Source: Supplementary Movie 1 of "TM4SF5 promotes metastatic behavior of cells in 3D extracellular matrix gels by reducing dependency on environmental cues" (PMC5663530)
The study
The authors embed human cancer cell lines with or without TM4SF5 in 3D gels of Matrigel and/or collagen I, film them live, and test how TM4SF5, signalling inhibitors and matrix components affect cell behaviour.

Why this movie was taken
It is the control of a pair. It shows SNU449Cp cells, human hepatocellular carcinoma cells that lack TM4SF5 and carry a control retroviral vector, embedded as individualized cells at higher density in 3D Matrigel. The companion movie shows SNU449Tp cells, which express TM4SF5. The frames carry no cell label; the file was matched by file order, clock and appearance. Single panel, time-lapse DIC (transmitted light), no fluorescent marker; grey levels do not report any molecule. Kept at 37°C, 5% CO2. One image per 20 min for about 20 h; the printed clock (read as h:min) runs from 00:00 to 20:40. The file repeats frames (247 frames, about 68 distinct). Scale bar 100 µm.

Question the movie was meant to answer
How do control cells without TM4SF5 behave in 3D Matrigel over about 20 h, in shape, movement and arrangement relative to each other?

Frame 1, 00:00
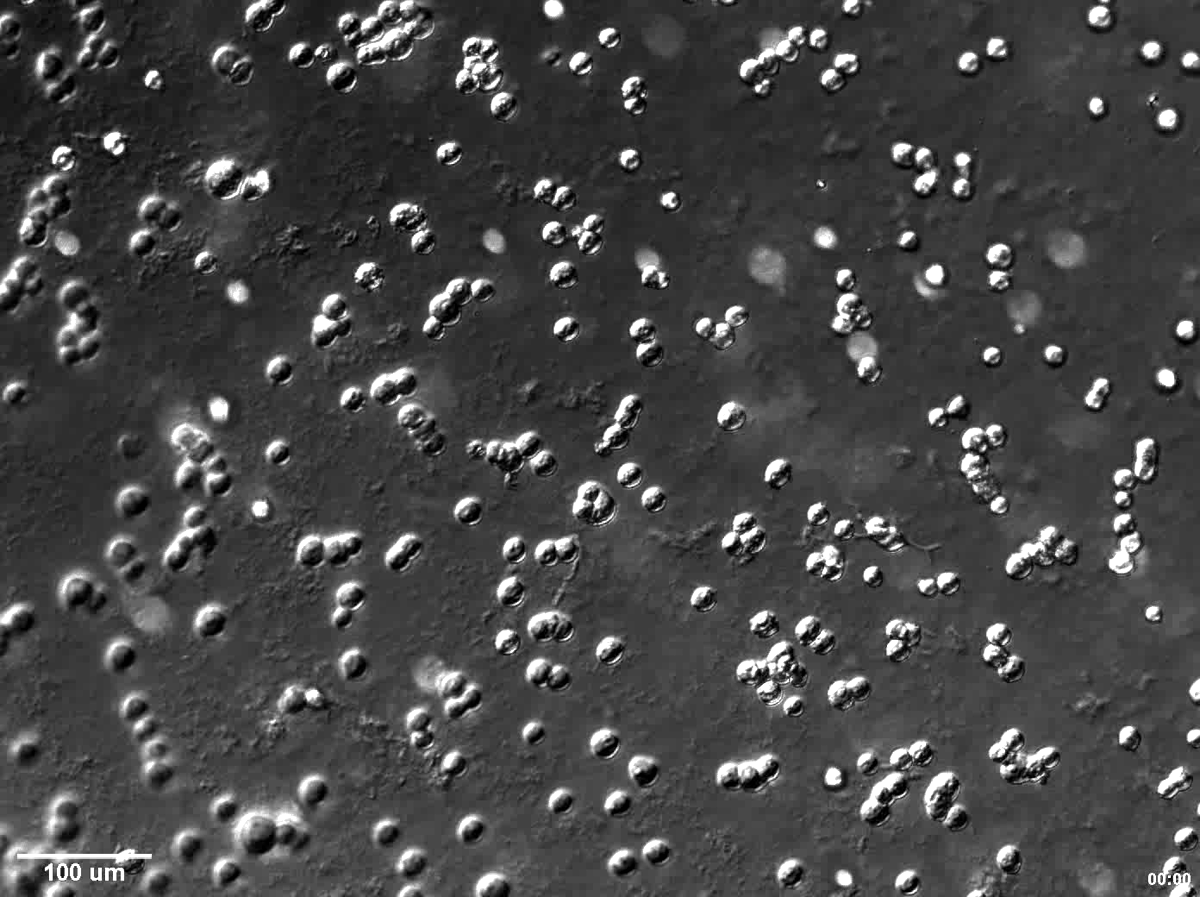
These are SNU449Cp cells, human liver carcinoma cells without TM4SF5, suspended in Matrigel, a soft basement-membrane gel rich in laminin and collagen IV. In such gels, cells generally grip matrix through integrins, polymerize actin into protrusions and pull with actomyosin; whether they then disperse or gather depends on the balance between matrix traction and cell-cell adhesion. TM4SF5, a four-transmembrane protein, is known from other work to associate with integrins and growth-factor receptors and to alter adhesion and migration signalling. This control asks what the cells do without it.

At the start the cells have barely engaged the matrix. Nearly all are rounded, about 15 to 20 µm across, as expected soon after detachment and embedding, when cortical tension dominates and adhesions have yet to mature. Many sit alone, but others already touch in pairs, short chains and small clumps, probably from incomplete dissociation, chance contact at high density, or early adhesion before filming. Individual outlines remain distinct within most groups, so these look like loose contacts rather than compacted aggregates. A thin, curved strand beside one group could be a cell process or a matrix fibre. Blurred cells lie at other depths, confirming a three-dimensional culture. One frame cannot show movement, so these starting contacts are the baseline for judging later association or scattering.

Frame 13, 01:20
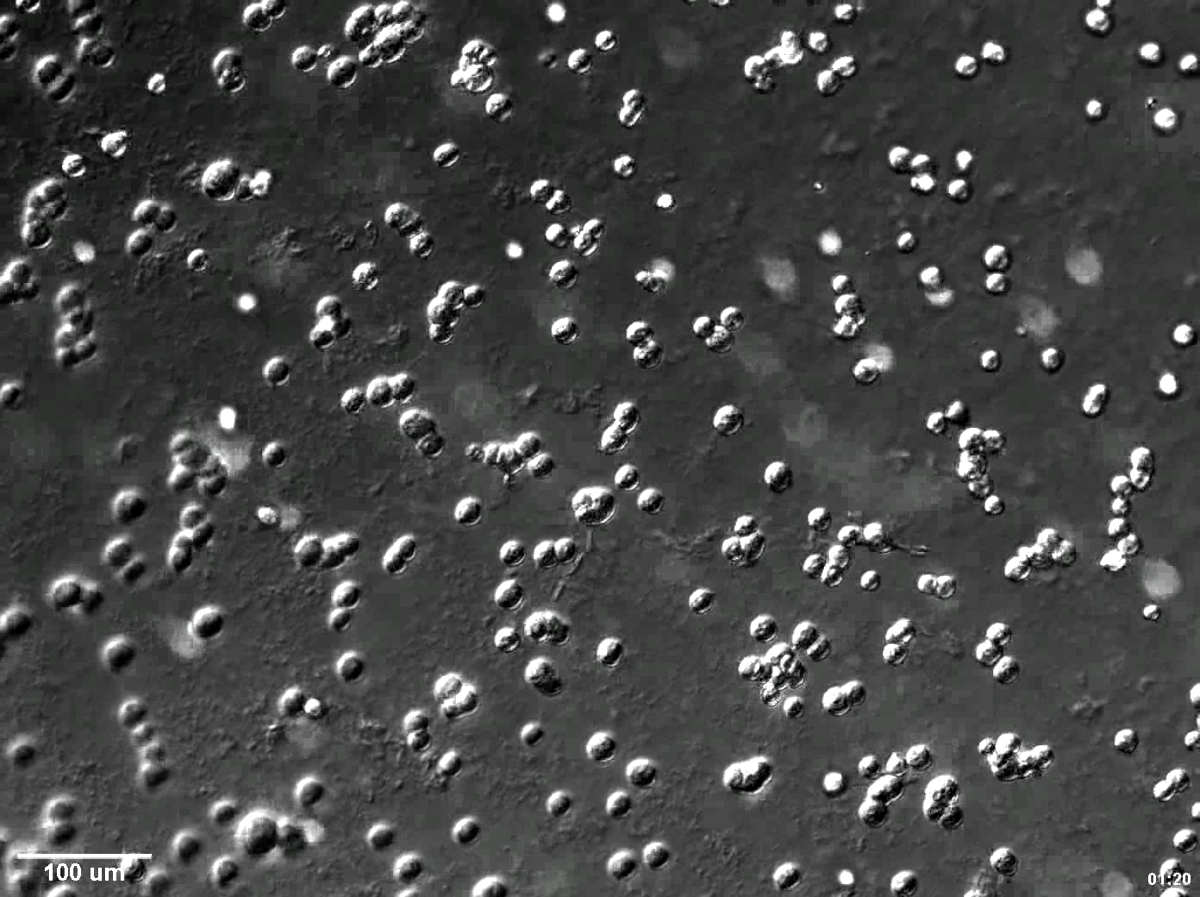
The cells are beginning to tighten the contacts they already had, and the first new contact forms across a short gap, while most single cells stay round and nearly stationary. A pair in the lower centre overlaps into one teardrop outline, a neighbouring three-cell row shortens into a compact mass, and a short chain in the upper left centre bends in on itself. In the lower right centre, a pair that began about 8 µm from a loose cluster touches it by 01:20, with a small knob on the pair's near side at the point of contact. The knob could be a bleb or a short protrusion; either could make first contact without the cells crawling far.

Cell-cell adhesion, probably through cadherins, would widen the contacts while cortical actomyosin rounds up the group. Cells rotating over one another in depth could also make a pair look merged, and nothing here identifies the molecules. SNU449 cells are described elsewhere as poorly differentiated and mesenchymal [PMC9865966], so the adhesion may be weaker than in an epithelial line.

Matrix engagement still looks weak, with no clear spreading or long protrusions on most single cells. Many out-of-focus cells shift together in one direction, so that movement is probably gel settling or flow rather than migration. So far association is local, over less than one cell diameter, with no clear long-distance gathering or dispersal.

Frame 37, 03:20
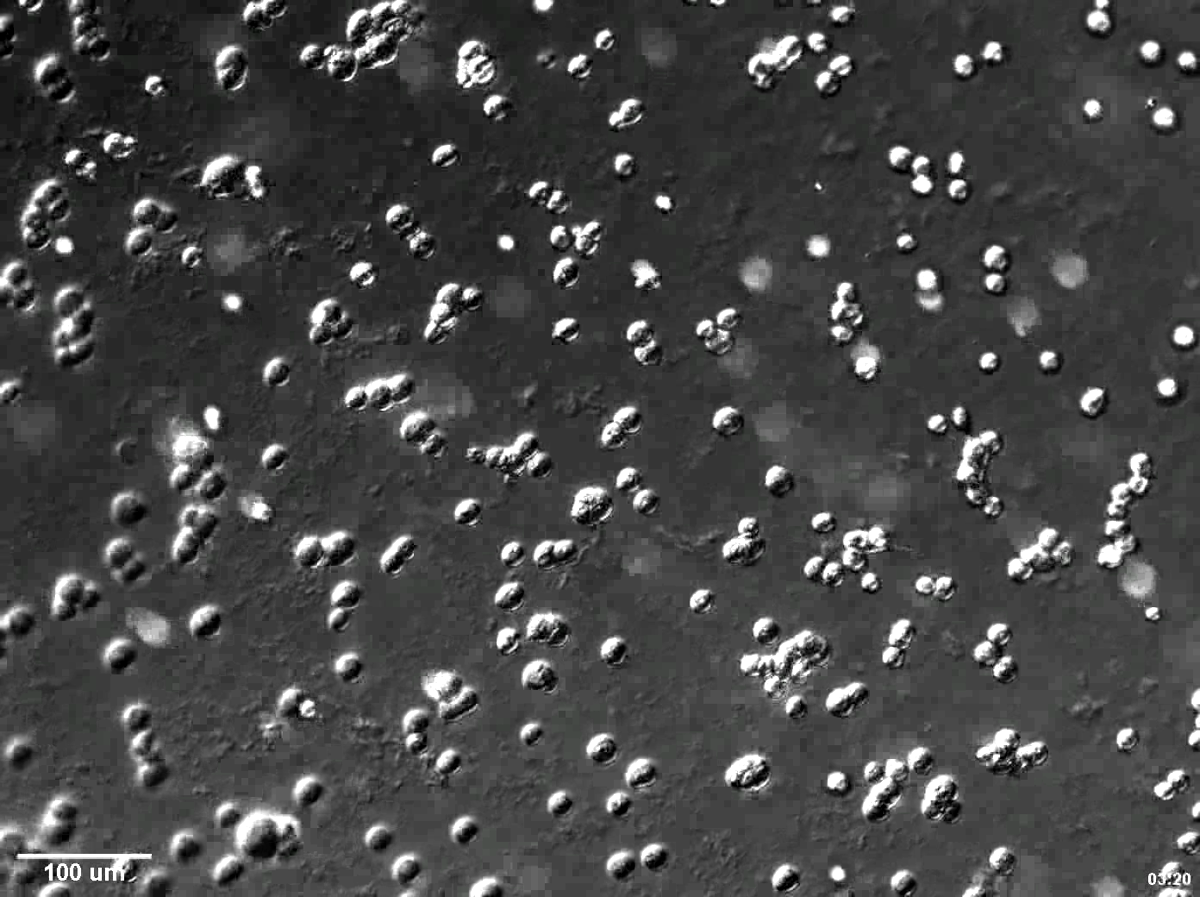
The cells keep consolidating with near neighbours, and separate groups now fuse across gaps smaller than a cell. In the lower right centre, the pair that had just touched the loose cluster is drawn into it between 01:20 and 02:40, turning the cluster into a denser, elongated mass, though a few cells beside it remain separate. Just above, the top cell of a trio reaches the cells around the fine strand by about 02:00, linking them into a chain, while the strand becomes faint. The lower-centre pair and three-cell row become a round and an oval body by about 02:40, and some other touching pairs pivot around each other.

Probably, adhesions widen where membranes meet, and actomyosin then shortens the free surface and pulls the cells together. Over a few micrometres, blebs, short protrusions or tension in shared matrix could bring neighbours into contact. The strand could be a process retracting or matrix being drawn in, or simply leaving focus.

Most isolated cells stay round and almost in place, so directed migration over long distances still looks limited. Blurred cells at other depths jump together between 02:00 and 02:20, strengthening the case for passive gel or focus movement. One now overlies a left-hand group, so the apparent joining there is not evidence of adhesion.

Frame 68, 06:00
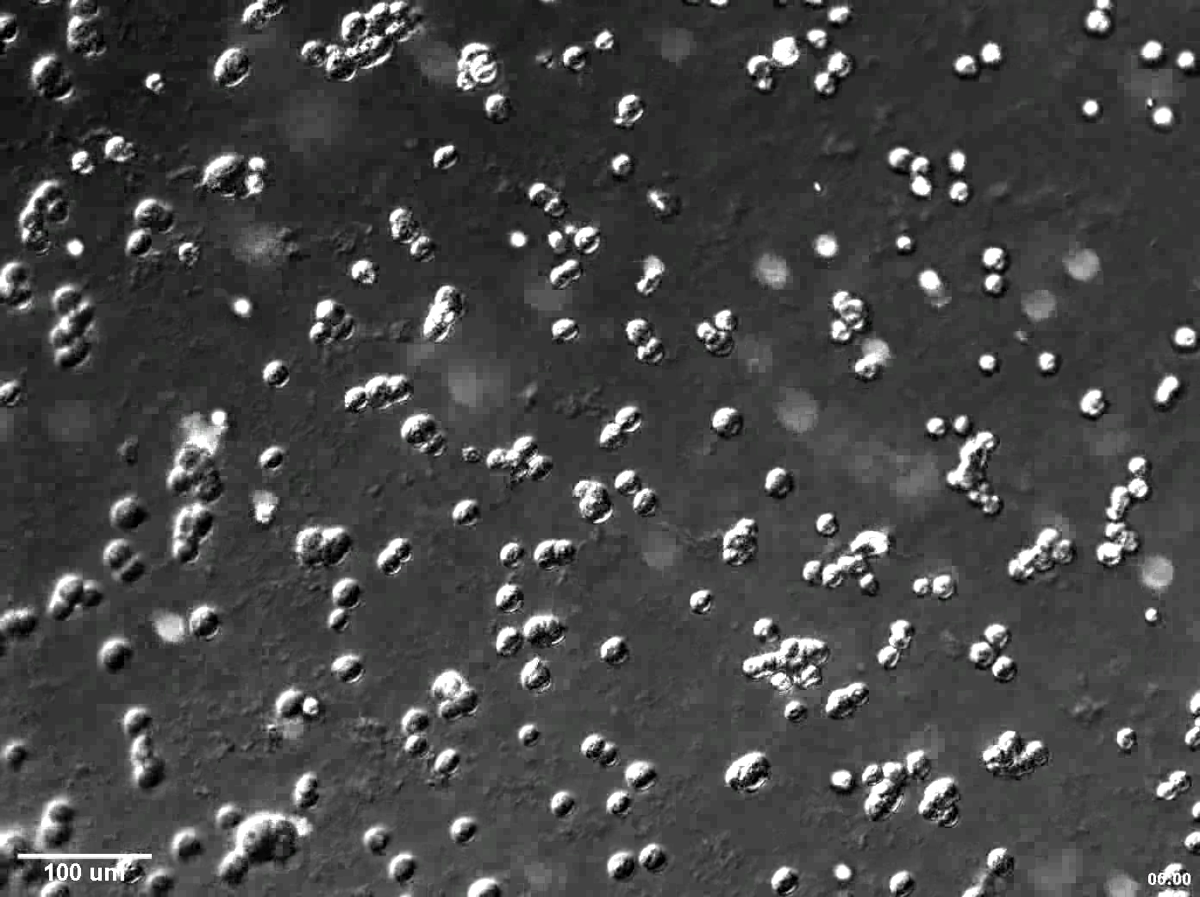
Compaction continues inside existing groups, while the gaps between most groups persist, and a few solitary cells now turn into pairs. Right of the upper-left centre, a branched group pulls in its side arm and becomes a smooth, elongated mass, mostly between 04:00 and 05:20. Left of centre, a three-cell row more slowly becomes a broad two-lobed body, and right of the middle a small clump draws its topmost cell into an oval. Probably, growing cell-cell adhesion and cortical tension reduce the free surface, as in a droplet rounding up. Some nearby rows stay extended, so groups differ in adhesion, tension or how firmly the gel restrains them.

Below centre, a large solitary round cell becomes two smaller touching bodies between 04:40 and 05:00 and stays so. That speed fits cytokinesis better than a neighbour drifting into focus, although no chromosomes are resolved. Near the right edge another round cell bends into a crescent at 05:00 and is elongated and two-lobed by 06:00. A third cell, left of these, is two-lobed at 04:40 but one oval again by 06:00, so a brief second lobe can also be a bleb, a rotation or daughters pressing back together.

Most single cells remain round and almost in place, with no clear invasive protrusions. Compaction therefore does not require long-range migration here. Out-of-focus cells again drift together, which fits passive movement.

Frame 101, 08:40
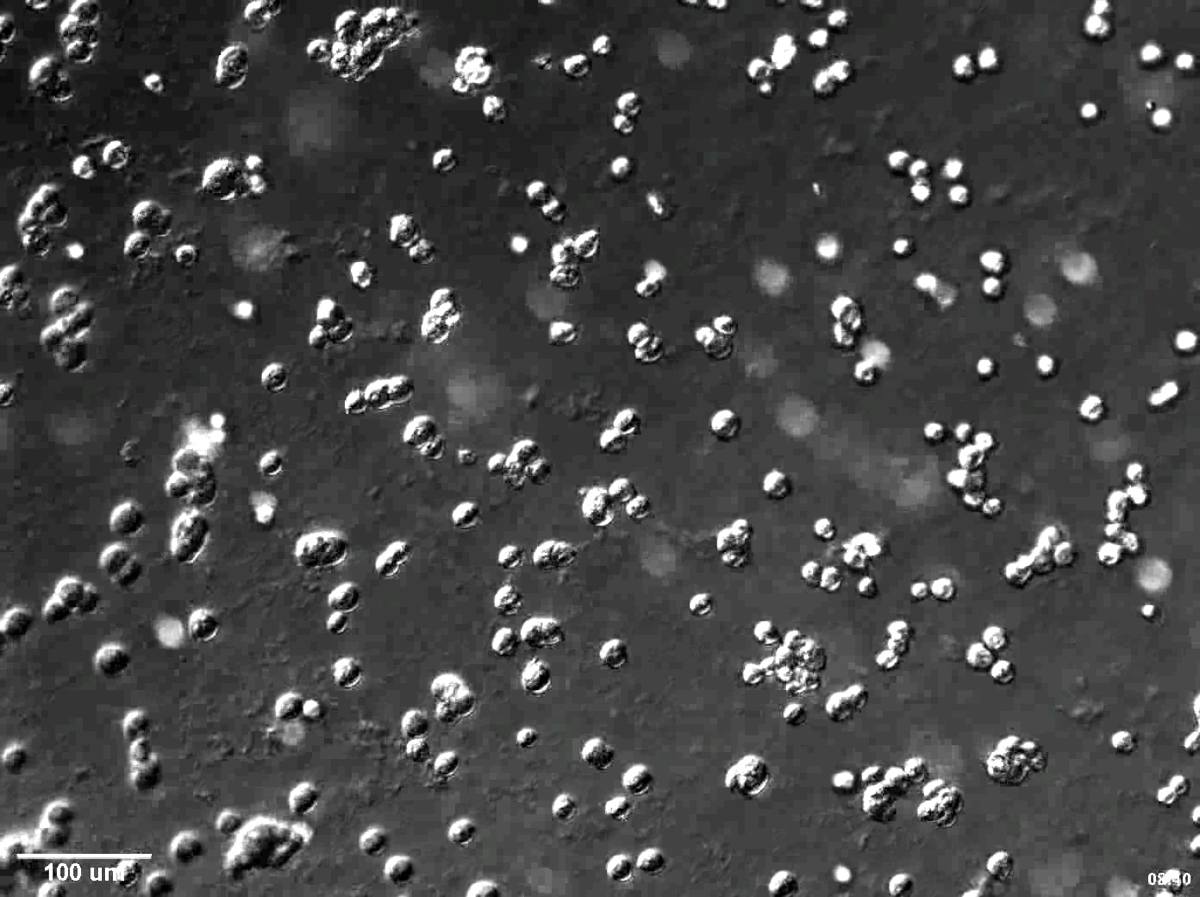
The cells go on joining across short gaps, but several compact groups now begin to reopen. Near the centre, a touching pair and a neighbouring clump close a gap of about 6 µm, meet by about 07:20 and stay attached. Higher up, separate small bodies with similarly narrow gaps link into one irregular group, mainly after 08:00. Over less than half a cell diameter, reshaping of the clump, short protrusions or tension in shared matrix could bring neighbours together; no clear protrusion bridges these gaps.

A three-lobed group at lower right rounds up, and the two-lobed body left of centre becomes a smooth oval. Yet the elongated mass right of the upper-left centre shows distinct cells again by about 07:20, and the large mass in the lower right centre becomes a rounder, grape-like cluster. A nearby chain tightens at one end while leaving cells behind. Contacts are probably still being remodelled as cortical tension competes with adhesion.

An upper-centre pair makes this plain: its two cells touched at the start, had drawn into nearly one outline by 06:00, and stand apart as two touching cells by about 07:00. This is a contact reopening, or one cell rolling out from behind the other, and not a division. Below centre, the two daughters of the likely division do the opposite and press into almost one outline by 08:40. Most isolated cells remain round and nearly stationary.

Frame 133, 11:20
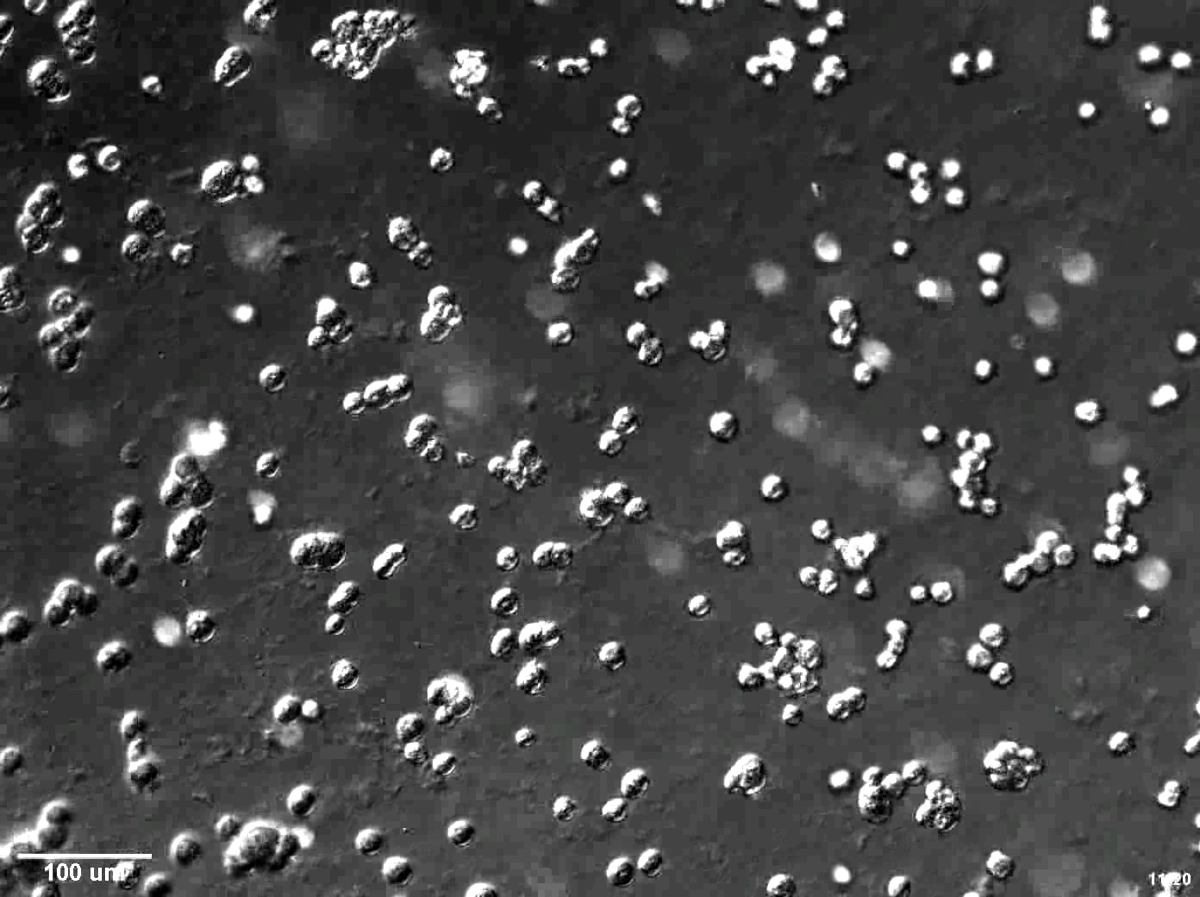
Arrangement changes little over this interval, but the groups now seem to grow from within as well as by joining. Left of centre, a solitary round cell is still single at 08:40 and is elongated and pinched into two equal lobes by 09:00. The furrow is clearest from 09:20 to 10:00; from about 10:40 the lobes draw closer and the furrow grows shallower, leaving a compact pair at 11:20. That rapid, symmetrical sequence fits cytokinesis better than a cell emerging from behind, although no chromosomes are resolved. It closely resembles the split below centre at 05:00, where the two bodies have since pressed back into one outline. Daughter cells that flatten against each other would seed a new group without any migration; a furrow that regresses, leaving one cell with two nuclei, could look the same.

Compaction is slower and local. In the upper centre, the recently linked bodies draw into one slanted, elongated mass, probably as contacts widen under cortical tension. By contrast, the large lower-right-centre cluster stays open, and the rounded group at lower right shows more distinct, bulging cells. Their contacts have probably relaxed or rearranged, since the cells do not disperse.

Most single cells still stay round and in place without clear protrusions, so adhesion, tension and division, rather than invasion, appear to shape these groups.

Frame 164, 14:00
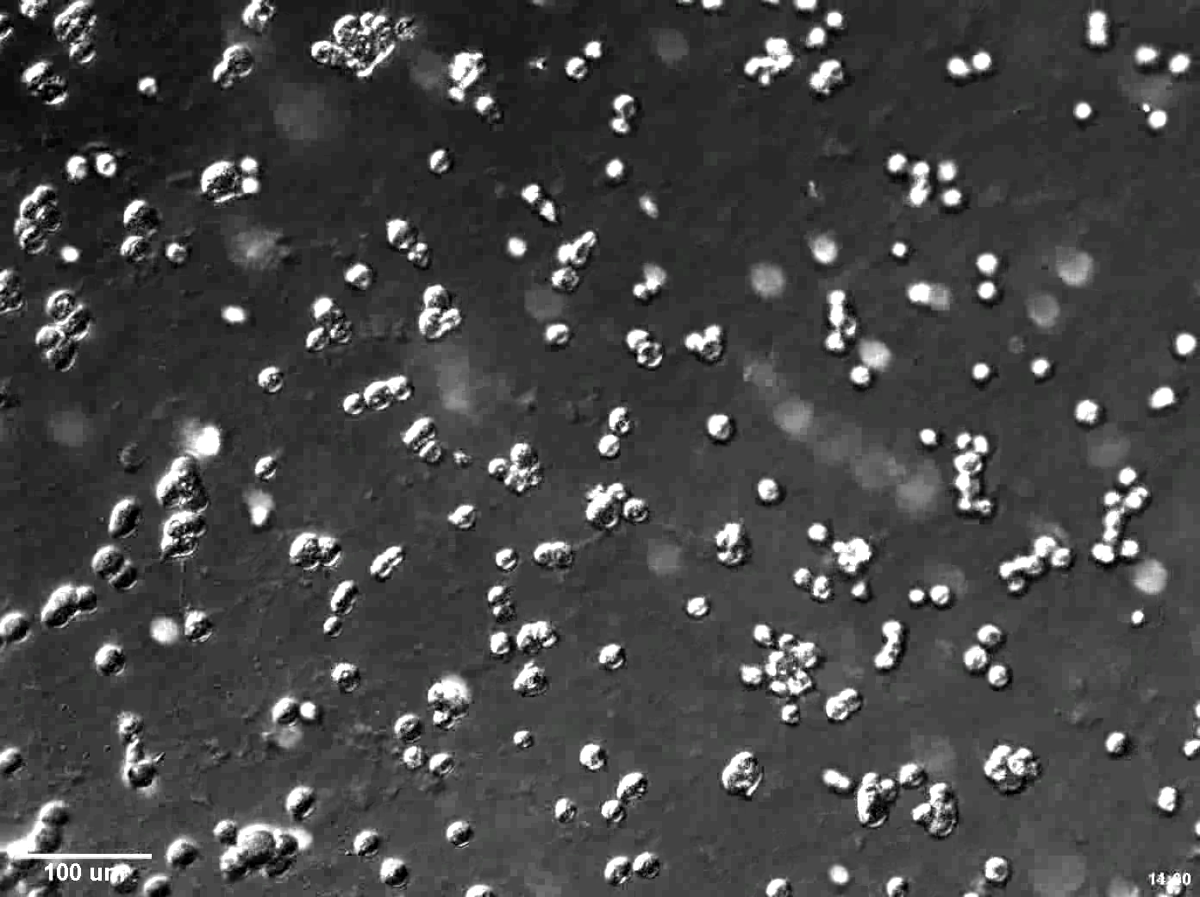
The groups keep remodelling in place, some tightening while others open, with little exchange between them. The central group draws its upper cells into a compact mass with one cell still on its right, and the two-lobed body beside it rounds up. Left of centre, the pair that probably arose by division loses its furrow and is one smooth oval by about 13:20, as expected if daughters flatten together under adhesion and tension. But the larger smooth oval nearby shows separate lobes again, and the slanted upper-centre mass, compacted by 11:20, resolves into a round lower cell and an elongated upper part. Compaction is therefore reversible in group after group. Probably the contacts are not yet stable enough to hold cortical tension, though cells rolling over one another or rounding for division could also restore distinct outlines.

At lower right, a round cell elongates by about 12:40 and stays so. Division is possible, but no clear cleavage is resolved.

A thin strand now shows more clearly between the left-hand groups and a single cell below. It could be a cell process or tensed matrix, yet the cell is not drawn in. Between the left-hand and central groups, one solitary cell puts out a short pointed tip by about 12:40, a rare sign of matrix engagement. Most other singles remain round and in place.

